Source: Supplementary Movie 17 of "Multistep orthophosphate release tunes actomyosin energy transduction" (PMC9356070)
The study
The authors ask how release of phosphate from myosin II relates in time to the power-stroke, the force-generating swing of the lever arm. They combine molecular modelling, single-molecule fluorescence and high-speed atomic force microscopy (hs-AFM).

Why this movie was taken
It is one of the raw hs-AFM movies supplying lever arm angle measurements. Purified rabbit skeletal muscle heavy meromyosin (HMM, two-headed myosin fragments) is bound to actin filaments on a mica-supported lipid bilayer. No ATP is added. The nucleotide condition is not stated for this file: the set covers ADP, ADP-metavanadate and ADP-para-aminoblebbistatin, and the last is likely here from the movie order, but unsure. There is no fluorescence; the colour scale shows surface height, brighter being higher. Three recordings are side by side, each with its own clock and scale bar (length not given for this file); by the end only the right panel remains and the others are black. Frames are 0.15 s apart; the clock runs from 0.15 to 10.20 s.

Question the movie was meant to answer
How are the lever arms of actin-bound myosin heads oriented relative to the filament, and does this orientation change over time?

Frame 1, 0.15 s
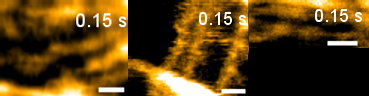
The system is actin with heavy meromyosin, a two-headed fragment of muscle myosin II. Each head has a motor domain that grips actin and holds nucleotide, and a long lever arm stiffened by two light chains; the two levers join at a coiled-coil tail, S2. In the working cycle, a head carrying ADP and phosphate binds actin, and its lever then swings by roughly 70 degrees to pull the filament. Phosphate leaves around the time of that swing, and the order is the study's question. Without ATP, bound heads cannot detach and re-prime through the normal cycle, so the bound ligand should bias the lever angle. If this is the para-aminoblebbistatin condition, the drug should favour an early state: in the ATP-driven cycle, blebbistatin makes heads accumulate before the stroke (PMC6050972). With ADP alone the literature disagrees, because some work puts the head at the start of the stroke and a crystal structure puts it nearer the end (PMC7582316).

Height supplies the contrast. In the middle recording, the long, roughly parallel strands are probably actin: the clearest one runs more than three scale bars, far longer relative to its width than a myosin head could be. It carries two raised knobs, and the lower one has a short side arm, as expected for a motor domain on actin with its lever pointing away. The tall body at the strand's foot is unidentified. The flanking recordings show ridges and strands that are harder to assign. One frame gives neither filament polarity nor motion, so the arms cannot yet be called pre- or post-stroke.

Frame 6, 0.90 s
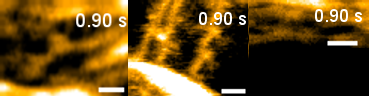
The HMM heads stay on their filament in this interval, with no lasting lever swing. In the middle recording, the actin strand, its knobs and the tall body at its foot move together by a little over one scale bar, about half of it in the first step and the rest by 0.90 s. Because the tall body moves as far as the filament, sample or scanner drift explains this better than actin sliding alone. The two knobs keep about one scale bar between them, so neither head has let go or stepped along actin. By 0.75 s both carry a short arm on the same flank, which could be two heads of one HMM or two separate molecules.

Two neighbouring actin strands interact more freely. They appear bridged at 0.45 s, are separate again by 0.60 s, and a tall spot lies between them at 0.90 s. An HMM reaching across with its second head, a passing molecule or tip contact could each explain this. The flanking recordings barely change. Stable attachment fits the absence of ATP, but says nothing about whether the levers are pre- or post-stroke.

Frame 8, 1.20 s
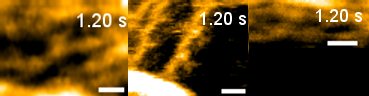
The two HMM heads on the clearest filament ride along with it, again without a secure power-stroke. In the middle recording, actin, knobs and tall body move sideways together by about one scale bar, two-thirds of it in the first step, so drift remains the simplest explanation. Both knobs keep their spacing and both side arms persist, the upper one about one scale bar further along actin than the lower.

The lower arm's apparent angle to actin opens from about 40 to 80 degrees over these frames. That is a swing-like change, but the filament itself tilts by about 8 degrees at the same time, probably because drift during a line-by-line scan skews shapes. The arm is also short and blurred, so I would not call it a stroke.

The tall spot between the neighbouring strands is gone by 1.05 s, which favours a passing molecule or tip contact over a lasting HMM bridge. The flanking recordings show no resolvable reorientation.

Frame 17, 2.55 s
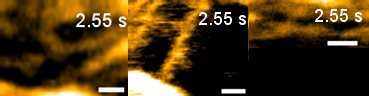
One of the two HMM heads on the clearest filament disappears from view while its neighbour holds on. In the middle recording, the upper knob and arm are present through 2.10 s, drop out at 2.25 s and are still absent at 2.55 s, leaving bare-looking actin where they stood. The lower knob stays at its place, and its arm remains visible throughout, so tip contact with the filament as a whole has not been lost. The upper head may have let go, folded down along actin, or begun moving too fast for the tip to trace. Release without ATP would be easier from a weakly bound, pre-stroke state, but this movie cannot show that.

The lower arm wobbles between about 40 and 80 degrees to actin around a mean near 60, without settling at a new angle. Some of that scatter is probably real flexing, though blur contributes.

A neighbouring actin strand becomes streaky and broken from about 2.1 s, and the gap beside the stable filament widens. Partial return at 2.25 s suggests a loosely held, wobbling filament rather than clean loss, although drift or tip force could contribute. In the left recording, strands join and separate modestly, but I cannot assign these contacts to heads.

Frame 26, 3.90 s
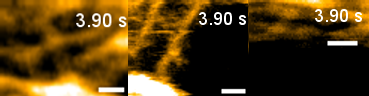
The missing HMM arm comes back at its old site and is lost again. In the middle recording, the upper knob and arm reappear at 2.85 s, reach furthest outward at 3.00–3.15 s, stand tallest at 3.30 s and are gone by 3.45 s, with no clear return by 3.90 s. Reappearing at the same distance from the lower knob suggests the same molecule rather than a chance arrival: a head tethered through its partner or S2 could leave actin and land again nearby. A fresh molecule at the same site, or a lever lifting into and out of the tip's reach, could look the same.

The lower head keeps its place on actin and its arm stays visible. The arm dips toward 40–45 degrees at about 3.00–3.15 s and then returns nearer 60, a short excursion rather than a lasting swing. The neighbouring strand regains a continuous outline and runs nearly parallel, which supports wobble rather than release.

In the left recording, a rounded mass beside the tall ridge becomes compact by 2.85–3.00 s, then spreads and appears thinly linked to the ridge at 3.45 and 3.90 s. It could be a mobile head touching actin, but the ridge moves toward it at about the same time, so this cannot be called binding or a lever swing.

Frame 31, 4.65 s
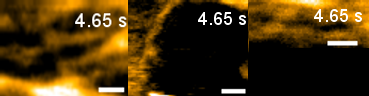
The lower HMM head keeps its grip on actin while the loose material around it breaks up. In the middle recording, the tall body at the filament's foot fragments from 4.20 s, is nearly gone at 4.35 s, returns as streaks at 4.50 s and is mostly absent at 4.65 s. The actin strand continues through the place it occupied, which confirms that the strand is a filament in its own right and that the body was a loosely held aggregate or other material, probably disturbed by the tip.

The lower knob keeps its place on the filament as both shift sideways by about one scale bar, so HMM stays bound while the filament slides or the scan drifts. Its side arm is distinct at 4.05 and 4.20 s and again at 4.50 s. It fades at 4.35 and 4.65 s, but the whole filament looks lower in those frames, so this is varying tip contact and not lever motion. The upper arm has not returned, which makes its loss more lasting than its earlier gap. No lasting swing is resolvable. In the left recording, the thin link to the ridge fades, suggesting a transient contact, while the right recording barely changes.

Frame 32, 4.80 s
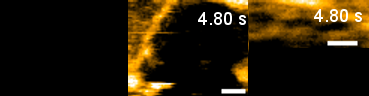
The HMM-decorated filament in the middle recording keeps its course and angle, and no lever swing can be resolved. The long strand, which I take to be actin, moves sideways by roughly a quarter of a scale bar, and a separate body at the opposite border moves further into view in the same direction. This shared movement favours scan drift over the filament sliding on its own.

A tall knob, the candidate HMM head, stands out on the lower part of the strand, with a short, blurred projection beside it. Its roughly constant place along the filament fits the stable attachment expected without ATP, but its lever is too indistinct to give an angle. The whole strand also looks taller, so the knob's extra height need not mean that myosin has changed shape. Tall material returns at the strand's foot as abruptly cut streaks, supporting a loosely held body disturbed by the tip.

The left recording has ended, leaving its possible head–ridge contact unresolved. The right shows no clear reorientation.

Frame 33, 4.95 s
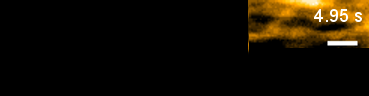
The middle recording ends here, so the disappearance of its filament and candidate HMM head is a loss of data, not detachment. Through its last frame at 4.80 s, the knob stayed on the strand I take to be actin. That fits lasting binding without ATP, but its lever was never clear enough to call pre- or post-stroke.

Only the right recording continues. It shows a tall ridge with lower, roughly parallel strands beside it, and at 4.95 s the lower strand stands taller while the gaps stay as low as before, with material still joining the strands in places. These strands could be actin filaments lying side by side, with bound HMM heads or levers partly filling the gaps, but no single motor domain or lever can be picked out. The strands keep their overall course. The stronger contrast over one 0.15 s step could reflect thermal motion of flexible HMM parts or varying tip contact, so it is not evidence of a power-stroke.

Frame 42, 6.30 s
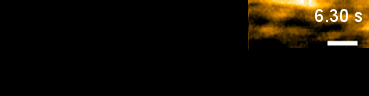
The strands in the right recording hold their course, and no lever swing can be resolved. If they are actin carrying bound HMM, this fits lasting attachment without ATP. Two raised lumps on neighbouring strands, possibly HMM heads or clusters of them, creep the same way along the strands by up to a fifth of a scale bar, and the whole pattern moves with them, so slow drift explains the movement better than a turning lever.

The material between strands is less steady. The lower strand looks continuous at 5.40 s, is patchy at 5.55 s and has separate lumps again by 6.30 s, while the gap above it deepens, partly fills and deepens again. This back-and-forth supports my earlier reading of the changing contrast as fluctuation, probably from flexible HMM parts moving faster than the scan or from varying tip contact. With no single lever visible, its angle and stroke state remain undetermined.

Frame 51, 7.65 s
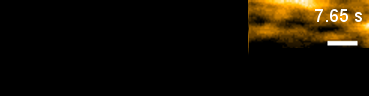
The strands in the right recording keep their course and spacing, with no resolvable lever swing. If they are actin carrying HMM, the complexes remain bound for another 1.35 s.

The lower strand fills in at about 6.60–7.20 s, drops back at 7.35 s to its 6.30 s height and is continuous again by 7.50–7.65 s. The neighbouring strand rises and falls with it, so much of this is probably a shared change in tip tracking rather than HMM heads settling onto actin. The gap above the lower strand narrows and widens in the same back-and-forth way, which extends the earlier fluctuation rather than showing progressive rotation.

Where the gap closes at the panel border, a tall body becomes more prominent from about 6.60 s and is tallest at 7.50 s. Slow drift, which brings more of the border into view, has nearly stopped by 6.75 s, so the later rise needs a change in height there. It could be an HMM cluster or a filament contact; being cut off by the border, it offers no lever angle.

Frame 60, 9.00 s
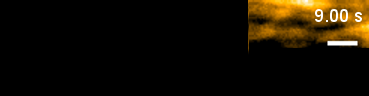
The strands in the right recording keep their course, with no resolvable lever swing. If they are HMM-decorated actin, the complexes stay bound to 9.00 s. With no lever distinguishable, a stroke could be finished, blocked, or happening too small or too fast to see.

The tall body at the panel border is still there. From 8.10 s its shoulder along the lower strand strengthens, is highest around 8.55–8.70 s, and is only slightly lower at 9.00 s. The strand pattern hardly shifts in this time, so drift into view is unlikely to explain the growth. A lasting HMM cluster or filament contact fits, but the neighbouring strand partly rises and falls with it, so varying tip tracking contributes. The gap beside it follows the same shared height changes even more closely, which weakens the case for HMM moving in and out of it.

Low material along the outer side of the lower strand strengthens by 8.10 s, then fades and returns. It could be a mobile HMM head or S2 tail, probably moving faster than the scan, but it gives no lever angle.

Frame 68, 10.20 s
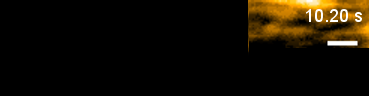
The presumed HMM-decorated actin in the right recording stays assembled through 10.20 s. Its strands keep their course and no lever swing is resolvable, which fits lasting attachment without ATP.

The tall body at the panel border peaks in height at 9.45 s, is still prominent at 10.05 s and drops abruptly at 10.20 s, when the gap beside it also reaches further toward the border. The whole strand pattern moves toward that border by about a fifth of a scale bar in the same step, so the body is mostly carried out of view. Its apparent loss is therefore drift, not an HMM cluster falling apart or a filament contact opening. The shoulder along the lower strand, strong at 9.45–9.60 s, had already weakened at 9.75 s, before this move, and partly recovered by 10.05 s, so it does fluctuate locally or with tip contact. The low material outside the lower strand is clearest around 9.15–9.45 s, then fades, as a mobile head or S2 tail might.

In this recording I see lasting assembly with local fluctuation, but no lever is clear enough to separate a blocked stroke from a completed one.

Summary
Each HMM head has an actin-gripping motor domain and a lever arm, and the two levers join at the S2 tail. Without added ATP, bound heads cannot detach and re-prime through the normal cycle, so the bound ligand should bias their lever angle.

In the middle recording (0.15–4.80 s), long parallel strands are probably actin, and the clearest one carries two knobs about one scale bar apart, each with a short side arm: the best candidates for HMM heads and levers. Filament and knobs shift together, mostly by drift. The lower head stays in place throughout. The upper arm is present to 2.10 s, missing at 2.25–2.70 s, back at 2.85–3.30 s and then not clearly seen again. A neighbouring strand frays at about 2.1–2.55 s and recovers by 3.90 s, and a tall, unidentified body at the strands' foot breaks up at 4.20–4.65 s. The left recording shows a possible brief contact at 3.45–3.90 s and ends after 4.65 s.

The right recording runs to 15.60 s. Its parallel strands, possibly decorated actin, keep their course to the end while the material between them fluctuates. Overall, the assemblies look lasting but locally flexible, and no secure power-stroke is resolvable.

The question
The movie answers this partly, and weakly. On orientation, the lower arm in the middle recording leans roughly 60 degrees from its filament, but filament polarity is not visible, so this cannot be called pre- or post-stroke. On change over time, its average stays near 60 degrees from start to end, with no lasting step of about 30 degrees. Single frames scatter between about 40 and 80 degrees, as at 0.90–1.20 s and 2.10–2.25 s. These could be brief lever swings, thermal flexing or blur in a short arm scanned line by line. The right recording, compared at 4.95 and 15.60 s, shows persistent strands without distinguishable levers. Small or fast swings could have been missed, and the unconfirmed nucleotide condition prevents a conclusion about the drug. Even if it is para-aminoblebbistatin with ADP, structural studies of blebbistatin disagree on whether the head sits near the start or the end of the stroke (PMC7582316).

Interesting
First, the middle filament's upper arm vanishes and returns at the same site while the lower head holds on. One head of a tethered pair may be letting go of actin and rebinding without ATP, as might happen from a weakly bound state. Confidence is low to moderate, because a lever moving out of the tip's reach would look similar. Comparing HMM with single-headed S1 at several tip forces and faster scan rates would test this.

Second, material joins the right recording's strands repeatedly. A tall body at the panel border is prominent from about 7.5 s to 10.05 s, then moves partly out of view as the whole pattern shifts by about a quarter of a scale bar by 10.35 s. HMM might crosslink two actin filaments with its two heads. Confidence is low, because filament contact or tip tracking, which also changes the neighbouring strand, could look similar. Bare actin, S1 and graded HMM concentrations would separate these.

Third, the left recording's thin link appears at 3.45–3.90 s and fades by 4.65 s. It may be a weak or searching head contact. Confidence is low, since the ridge moves toward the mass as the link forms. Measuring contact lifetimes across nucleotide states and salt concentrations, with the filament independently identified, would test it.

